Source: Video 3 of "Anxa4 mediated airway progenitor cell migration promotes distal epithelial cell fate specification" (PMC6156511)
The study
The authors film explanted embryonic mouse lungs to follow single airway epithelial cells, and use conditional knockouts to test what FGF receptor 2 and the membrane-binding protein Annexin A4 (gene Anxa4) do in these cells.

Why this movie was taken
It is the control for a matching film of lungs lacking Anxa4 in the labelled cells. The frames are labelled "Control"; from the text the genotype should be Shh-CreER/+; Anxa4 F/+; Rosa26-mTmG (one copy of Anxa4 floxed). Tamoxifen at E9.5 switched on membrane GFP (green) in a scattered subset of airway epithelial cells, so other cells are present but not seen. The field is the tip of the first lateral branch of the right caudal lobe, E12.5, in agarose at 37 °C. Two-photon stacks (25 sections, 5 µm apart) were taken every 10 min for 5 h; clock in h:min. No scale bar; whether frames are projections is not stated.

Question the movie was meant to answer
How do individual epithelial cells at a control airway bud tip move, and what happens to the shapes of the cells and the bud over five hours?

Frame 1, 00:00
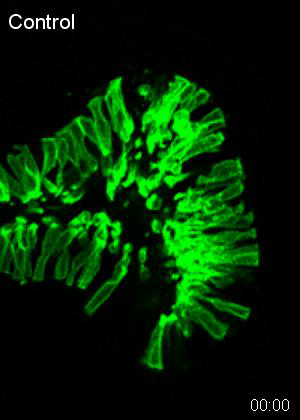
This is the growing tip of an airway: a single-layered epithelial tube whose cells point their apical ends at a central lumen and rest their basal ends on a basement membrane, with unlabelled mesenchyme outside. In developing lung generally, FGF10 from that mesenchyme signals through epithelial FGFR2 to drive bud outgrowth, while cells divide and rearrange. How individual cells move within the layer is the open question. Annexin A4 binds membranes in a calcium-dependent way. These cells should keep one working Anxa4 copy, so their behaviour is the baseline for cells that lose both.

Membrane GFP marks only recombined cells, so the dark gaps between them are probably unlabelled neighbours rather than holes in the epithelium. The stalk has tall, slim cells lining both sides of a narrow lumen. At the tip the epithelium has swung outward into a much broader cap, its cells fanned radially with wide, blunt basal ends along a convex outer face and crowded, narrower apical ends. The cap is already wide, but its distal face shows no clear cleft, so a split into two buds cannot be called yet. Small rounded profiles near the lumen could be dividing cells, which round up apically in this type of epithelium, or apical ends cut across; later frames may separate these.

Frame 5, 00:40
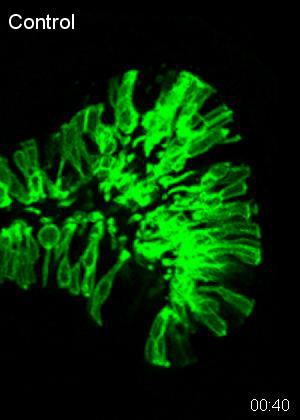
The airway epithelium is dividing as its cells change shape in place. In the distal cap, a broad cell rounds into a sphere by 00:10, splits in two by 00:20, and its daughters are already lengthening again by 00:30–00:40, a slim process reaching from them toward the lumen. Rounding probably reflects cortical tension and swelling that make room for the spindle. A second sphere, on the cap's shoulder at 00:30, has given way to smaller profiles, probably daughters. In the stalk, a newly rounded cell sits near the lumen above a thin basal stem, consistent with its body moving apically while a tether to its basal side remains. These spheres are much larger than the earlier luminal profiles, so most of those were probably cell ends.

Non-dividing cells reshape too: the slanted cell where stalk meets cap swaps its blunt basal end for a taper and a bulging middle, perhaps as its nucleus moves. Apical ends now crowd the lumen, though depth drift could contribute. The outer face advances little, with no clear cleft.

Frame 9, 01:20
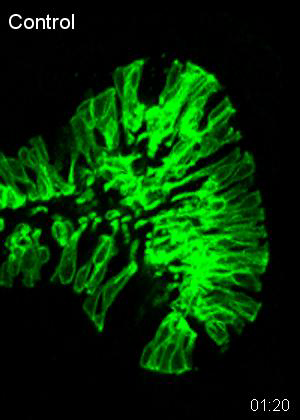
The bud is broadening while its cells largely keep their places in the layer. Both flanks of the cap move outward and its radially arranged cells go with them, so the cells appear to be carried along in the sheet rather than crawling past one another. The distal face also shifts outward, but stalk cells shift distally at least as far, so this part is displacement of the whole tip, by stalk elongation or drift of the explant, and does not show outgrowth at the face. Added cells and lumen pressure could both contribute to the broadening. The convex face still has no clear cleft.

The tethered stalk cell confirms mitosis: it stays spherical at 00:50, and by 01:00 two daughters lie side by side along the lumen. That placement suggests a spindle parallel to the apical surface, which would tend to keep both daughters in the layer. By 01:20 they are elongating toward the basal side, probably regaining columnar shape.

The proximal wedge of the cap now shows several complete cells with broad basal ends and pinched apices. Some were already faintly visible, so they probably came into focus rather than being newly made.

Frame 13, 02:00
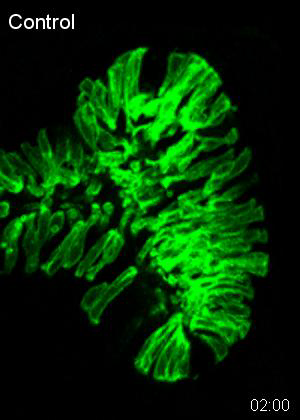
The bud is now broadening more than it lengthens. Both flanks of the cap move outward while its distal face stays almost level, so growth or cell rearrangement is probably widening the tip. In other lung buds a tip widens before it splits, but this face still has no cleft, so the widening could also be plain enlargement or a slight tilt.

Cells remodel as they are carried along. In the proximal wedge, broad cells become longer and slimmer while their apical ends stay gathered. Where stalk meets cap, the slanted cell loses its tapered basal point and ends more bluntly, beside a bulging neighbour, while its apical end barely shifts. That reversal suggests a mobile basal side on a more stable apical attachment, probably through junctions, though nuclear movement could also drive it.

On the distal shoulder, a cell is rounded at 01:40–01:50, possibly entering mitosis; by 02:00 internal membranes break its smooth outline, and these could be daughters or overlapping neighbours. Nearby on the upper distal face, a cell keeps a basal foot at the end of a thin thread while its body lies nearer the lumen. Extra faint stalk cells probably came into focus.

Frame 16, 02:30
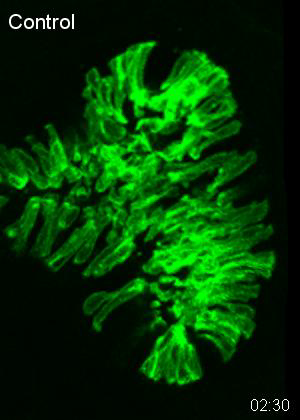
The bud keeps widening while its cells change shape without leaving their neighbours. Both flanks move further apart, mainly on the upper side, but stalk cells move distally at least as far as the distal face does, so its modest advance is shift of the whole tip and no evidence of outgrowth. The distal face still has no cleft.

On the upper distal face, a cell refills its basal side. Its small basal foot on a thin thread at 02:00 swells into a rounded bulb by 02:10; by 02:20 the neck has thickened, and by 02:30 the cell is a column. This fits its nucleus and cytoplasm moving basally down an attachment it had kept. Lung epithelium at this stage is pseudostratified, with nuclei at different apical–basal heights (PMC8570695), although no nucleus is visible here and no division follows.

Where stalk meets cap, the slanted pair forks: their basal ends separate while they stay close apically, supporting a freer basal side. The proximal wedge also fans wider basally around gathered apices.

The rounded shoulder cell still shows no clear daughters, so that mitosis remains unproven. Membranes now crowd the luminal gap at the cap's entrance, probably because the optical plane grazes the lumen wall rather than because the lumen closed.

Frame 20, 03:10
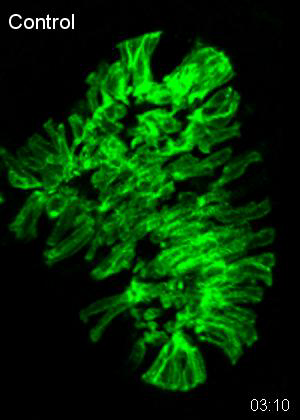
The bud keeps widening sideways while its tip stalls: both flanks move apart, but the distal face barely advances, even as stalk cells shift distally, and it forms no cleft. A dark slit between labelled groups on the upper distal shoulder is probably unlabelled neighbours.

Two cells round up beside the lumen. On the upper flank's stalk-facing side, a swollen cell still trailing slender basal membranes at 02:40 becomes rounder by 02:50; at 03:10 smaller profiles take its place, possibly daughters. In the stalk, a compact sphere forms at 03:00–03:10, probably entering mitosis. Both fit division at the apical side, where lung epithelial nuclei are largest and roundest (PMC8570695).

The forked pair slims as one cell loses its basal bulb and membrane gathers at their shared apical end, so cell contents probably shifted apically. Dark gaps reappear along the stalk lumen and inside both the upper and lower halves of the cap, supporting that the lumen never closed. Where the shoulder cell had rounded, two broad-based cells now lie side by side; whether they are its daughters or neighbours that were there before cannot be told, so that division stays unresolved.

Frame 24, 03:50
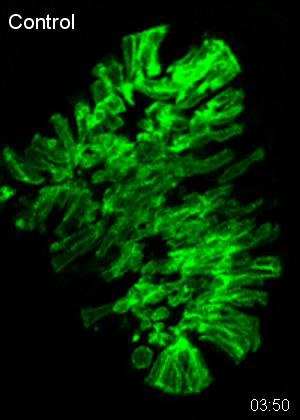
Cells keep rounding up and reshaping while the bud widens. Beside the proximal wedge, a slim, faint cell opens into an oval by 03:30 and a smooth sphere by 03:50, probably entering mitosis. In this plane it sits well away from the lumen, as the first dividing cap cell did and unlike the dividing stalk cell. Mitosis is normally apical in pseudostratified epithelia (PMC8570695), so curvature out of the plane probably hides its apical position. The stalk sphere loses its outline without clear daughters, leaving that division unproven.

One arm of the forked pair disappears between 03:20 and 03:30, but its basal tip stays behind as an isolated spot that fades slowly. A full retraction would have taken the tip too, so the arm probably thinned or left the focal plane. The remaining arm ends in a widened foot, joined by a thin neck to a swollen body near the lumen at 03:50, which fits cell contents moving apically while a basal attachment persists.

The lumen gap in the upper cap widens as neighbouring apical ends part, and a second gap persists in the lower cap, with membranes stretched between them. Lumen expansion or a depth shift could do this. Both flanks spread, while stalk cells move distally as far as the face. No cleft forms.

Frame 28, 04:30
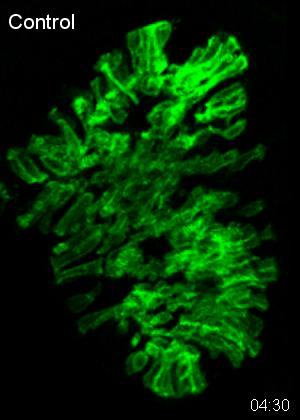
Epithelial cells keep dividing and shifting their contents along the apical–basal axis while the bud widens. The sphere beside the proximal wedge divides: it is still single at 04:00, a membrane partitions it by 04:10, and two small rounded daughters lie side by side at 04:20. By 04:30 one is a clear oval and the other has dimmed behind it, probably slipping out of focus. Within the wedge, a rounded profile appears near the gathered apices at 04:00 and is a distinct oval by 04:30, possibly another cell preparing to divide.

The former fork's remaining arm thickens from a thin neck into a column, so its contents probably spread back basally along a retained attachment. Beside it, a cell with a rounded basal bulb on a thin apical neck emerges faintly from 04:00, probably coming into focus. On the upper distal face, a column appears to become a basal bulb on a thin neck by 04:30. Such shapes fit contents moving both ways in a pseudostratified layer, though nuclei are unlabelled.

Both flanks spread slightly, while the distal face barely moves. Isolated basal ends still hold its convex outline across the dark gaps, arguing against a cleft. Extra lower-stalk cells probably entered focus.

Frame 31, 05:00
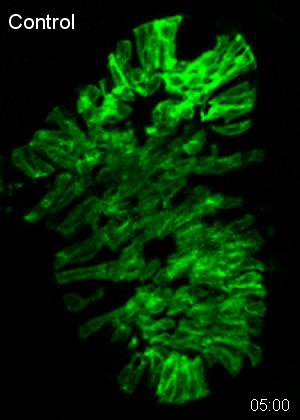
The bud ends the five hours wider and without a visible split, its epithelial cells still changing shape inside the layer. Beside the proximal wedge, the daughter still in view stretches from an oval into column-like outlines by 05:00, which fits a return to columnar form soon after division. The oval inside the wedge instead disappears among slim columns by 04:40, weakening the suggestion that it was preparing to divide. At the stalk–cap border, the cell with a basal bulb on a thin neck sharpens and rounds further.

On the upper distal face, the basal bulb fills out into a tapered cell while a separate rounded body becomes distinct nearer the lumen. The earlier "neck" may therefore have joined two overlapping cells, or cell contents may have moved back along one.

In the upper flank, crowded membranes resolve into rounded profiles, possibly mitotic cells but equally cell bodies cut across. The upper distal face shifts outward together with the nearby stalk cells. The middle of the face now looks flat or slightly set back, but this happens as dim basal ends fade there while brighter cells beside them hold position, so loss of focus explains it better than an inward fold. Two separate lumen gaps remain in the upper and lower cap. No cleft can be shown.

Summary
The bud tip is a polarised epithelial sheet around a lumen. In lung generally, FGF10 from the mesenchyme acts through FGFR2 to promote its growth. Here the sheet widens while its cells divide and reshape within it. From 00:00 to 05:00 the flanks move apart by roughly a third of the starting cap width. The distal face shifts outward in steps until about 03:50, but stalk cells shift at least as far in most intervals, including 00:40–01:20, so little or none of that is outgrowth at the face. Its middle then dims and looks flatter. A wild-type tip filmed in the same study also widens, by about a fifth, and flattens.

A cap cell rounds by 00:10, divides by 00:20 and re-elongates by 00:40. A stalk cell, rounded near the lumen above a basal stem, gives two side-by-side daughters at 01:00. A sphere beside the proximal wedge (03:50) is partitioned by 04:10, paired at 04:20 and column-like by 05:00. Other cells shift their bulk along the apical–basal axis, notably one on the upper distal face (02:00–02:30) and the stalk–cap pair (02:00–04:30). Division, remodelling and lumen pressure could all contribute to widening; the movie does not separate them.

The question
Partly answered. Labelled cells travel mainly with the sheet. The unlabelled gap on the upper flank persists between labelled groups from 00:00 through 05:00, arguing against extensive mixing. Local neighbour exchange is not excluded: 3D imaging of mouse lung epithelium finds it common along the apical–basal axis and over time (PMC8570695). Individual cells take the form of columns, tapered shapes and bulbs or feet on thin necks (02:00–02:30, 03:50–05:00), and some round up to divide (00:10–00:20, 00:40–01:00, 03:50–04:20). The bud becomes wider and flatter-ended, without a proven split (00:00, 02:30, 05:00). Drift, focal change and mosaic labelling prevent continuous tracking of most cells and any measurement of directed migration. Alone, this control says nothing about Annexin A4's role.

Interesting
1. The stalk cell divides beside the lumen above an apparent basal tether, and its daughters align along the lumen (00:30–01:20). Two cap cells divide well away from any visible lumen (00:10–00:20, 03:50–04:20), perhaps because curvature hides their apical side. Tethering could help daughters regain their places. The divisions are fairly certain; inheritance of the tether is not. Sparser membrane label with a nuclear reporter, filmed every 2–3 min in full 3D, would test this.

2. A cell on the upper distal face refills a basal foot through a thin neck within 30 min (02:00–02:30), and the stalk–cap pair's basal ends taper, separate and refill while their apices stay close (02:00–04:30). Cells may keep both attachments while their contents shuttle, as in interkinetic nuclear migration. Confidence is moderate: the pair's lost arm left its basal tip behind (03:30), so it thinned or left focus. Junction and nuclear reporters, with acute myosin or integrin inhibition, would separate nuclear movement from changes in adhesion.

3. From about 03:10 two lumen gaps lie in opposite halves of the widened cap; both enlarge by 05:00, with membranes stretched between them. This could be early bifurcation, but confidence is low, since a plane grazing the lumen wall would look the same and the set-back of the mid-face comes from fading basal ends. Longer filming with all epithelium labelled and a lumen dye would test it.

